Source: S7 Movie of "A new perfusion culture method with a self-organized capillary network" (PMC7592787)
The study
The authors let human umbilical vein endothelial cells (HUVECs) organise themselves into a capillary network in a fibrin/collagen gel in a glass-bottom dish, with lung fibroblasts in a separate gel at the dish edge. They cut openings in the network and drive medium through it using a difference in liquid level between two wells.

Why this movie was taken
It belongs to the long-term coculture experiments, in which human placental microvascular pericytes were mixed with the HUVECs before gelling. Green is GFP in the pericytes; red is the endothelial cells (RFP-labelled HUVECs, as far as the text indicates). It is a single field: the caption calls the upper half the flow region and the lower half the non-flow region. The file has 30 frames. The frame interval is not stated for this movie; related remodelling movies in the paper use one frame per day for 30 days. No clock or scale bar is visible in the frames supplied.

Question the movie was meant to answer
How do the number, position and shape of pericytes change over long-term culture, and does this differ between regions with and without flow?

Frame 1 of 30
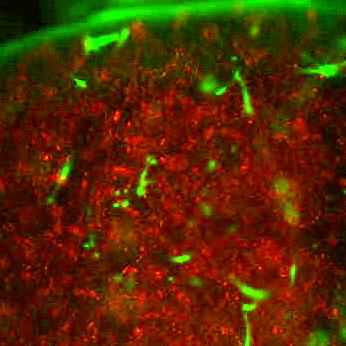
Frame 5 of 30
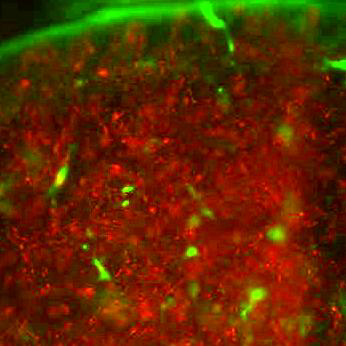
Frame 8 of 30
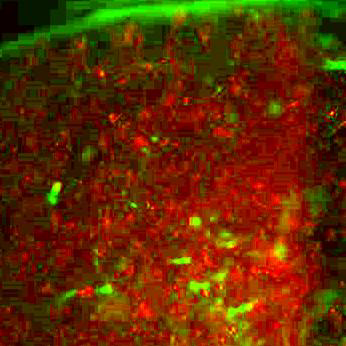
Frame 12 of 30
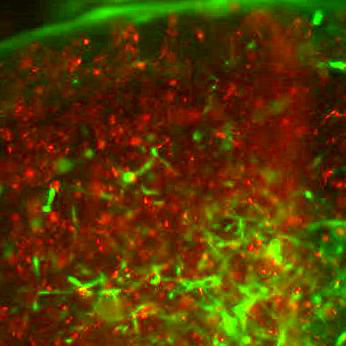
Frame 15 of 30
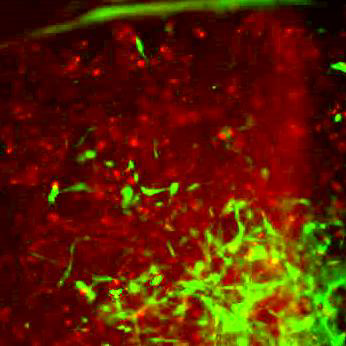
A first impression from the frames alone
A rounded pericyte appears to travel away from the flow side, park, and sit at the site where the mesh then forms. Seen: a blurred, rounded GFP body shifts deeper in nearly every frame from 2 to 7, by about a tenth of the field width. It then stays almost still through about frame 13. No leading process is resolved. A second faint body behind it also shifts deeper, and a thick cell nearer the core moves deeper too. Branched mesh appears around the parked cell in frames 9-10. The anchored border spindle holds its place for most of this shift, so whole-field drift does not explain it. Inference: pericytes may gather before the mesh forms, with the rounded body as a possible organising point. Local gel sagging, or different cells appearing in turn, could look the same.

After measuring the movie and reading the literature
One rounded pericyte moves; no organiser role seen
One rounded green body, probably a pericyte or small clump, moves about an eighth of the field deeper into the no-flow area and then stays put, but the pericyte mesh grows no faster around it than at a typical spot nearby.

Two things first. The tests that an organiser claim most needs, ablation, depth and finer time sampling, cannot be run on this file. The tests that can be run came out against it.

The movement is real, for 1 of 1 named body in one movie. Between frames 2 and 7 a rounded green body goes from (287,209) to (281,252), 43.7 px or 12.6% of the field, then holds its depth within about 3 px to frame 13. Its diameter stays near 14 px in frames 2-8, and random positions never gave such a chain in 20,000 trials. Nearby endothelial texture shifts by no more than 1 px per frame up to frame 8, while a test shift of 9 px was read as 10. This is unusual rather than general: 1 of 12 linkable bodies shifts deeper by 20 px or more. With it left out, lower-right bodies show no clear net movement deeper. The faint follower makes one jump and may not be one object, and the core cell swings back and forth.

The interpretation fails on both counts. Gathering before the mesh predicts rising green cover, but the lower-right quadrant stays at 0.06-0.10 through frame 6 and rises only in frames 7-9. Organising predicts faster growth around the parked body. With the body masked, growth there at mesh onset lies at the 35th-67th percentile of lower-right points in every setting tried, and is fastest elsewhere. My first version of this test compared levels and was confounded by cells already at the core; the gain test replaces it. One result leans the other way: by frames 12-13 the narrow ring has gained more than 75-80% of points, and frame 14 is at the 82nd-84th. It comes after mesh onset and is gone in frame 15, so a late local role is not excluded. Frames 8-9 are heavily compressed.

What is seen is one body moving relative to the endothelial layer. That it migrates actively, that PDGF-B drives it, and that it is one cell are untested. By the figure's scale it is about 69 µm wide and moves about 210 µm, so it may be a clump or out of focus, and passive transport remains open.

The paper already reports migration away from the flow region from this movie and extensive proliferation in the non-flow region. Fig 5c puts the flow line above the body's starting point, so this body is not seen leaving flow. Fig 3 and S3 Fig show no tracks. Pericyte motility in fibrin is known from PMC3877341. What is left is one track and a negative organiser test.

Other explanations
1. Whole-field drift or sliding of the endothelial layer. For: the body is blurred and may lie at another depth. Against: red texture near the track is still to 1 px while the body steps 9-13 px, with a positive control; 1 of 12 linked bodies moves this way. About 5%, mostly movement of another gel layer.
2. Different cells appearing in turn. For: about one frame per day (inferred). Against: constant diameter in frames 2-8, 0 of 20,000 chance chains. About 5%.
3. Passive transport of a rounded cell or clump, in a lumen or on the gel surface. For: round, no process resolved, about 69 µm across. Against: slow steps over days in a region labelled non-flow. Cannot be tested here. About 20%.
4. A founding organiser of the mesh. For: filaments appear near it in frames 9-10. Against: average gain around it. About 4%.
5. Compression artefact. For: frames 8-9 are blocky, so branching there is unreliable. Against: the move is in frames 2-7, which are cleaner. Under 3%.

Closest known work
Nearest: PMC7592787 (source; long sections and Figs 3, 5, S3 opened): same movie, reports migration away from flow and proliferation in non-flow for the population. Left over: one measured track and the negative organiser test.
PMC3877341 (passages opened): real-time videos of pericyte recruitment to and motility along endothelial tubes in 3D fibrin over 24-120 h. Same: pericytes moving in fibrin co-culture. Differs: no flow border and no rounded traveller in those passages.
PMC11219904 (passages opened): pericytes invade 3D collagen in response to PDGF-BB, PDGF-DD and endothelin-1; no flow border.
PMC4512698 (passages opened): pericytes covering sprouts in a fibrin chip; no tracks in those passages.
PMC6944695 (passages opened): pericytes in fibrin microvascular networks; no tracking in those passages.
PMC10745711 (passages opened): tri-culture with flow; vessel measures, no pericyte tracks in those passages.

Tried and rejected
Drift, sliding of the red layer with a shift control, repeated frames and chance linking: rejected as causes of the track.
Group-wide movement deeper: with the tracked body included, lower-right links lean downward (16:7, 12:5, 11:4). Without it the lean is 11:6, 7:4, 6:3 and the mean shift 0.9-1.4 px with standard error 0.9-1.0, so not shown.
First ring test compared levels and placed the peak at the core. The core already held green cells in frame 1 (0.23 cover), so it could not separate old cells from new mesh; replaced by the gain test with the body masked.
Gaussian widths fail from frame 9 because of neighbouring green; half-maximum regions used instead.
Not possible with this file: z position, active versus passive motion, ablation, a second pericyte movie.

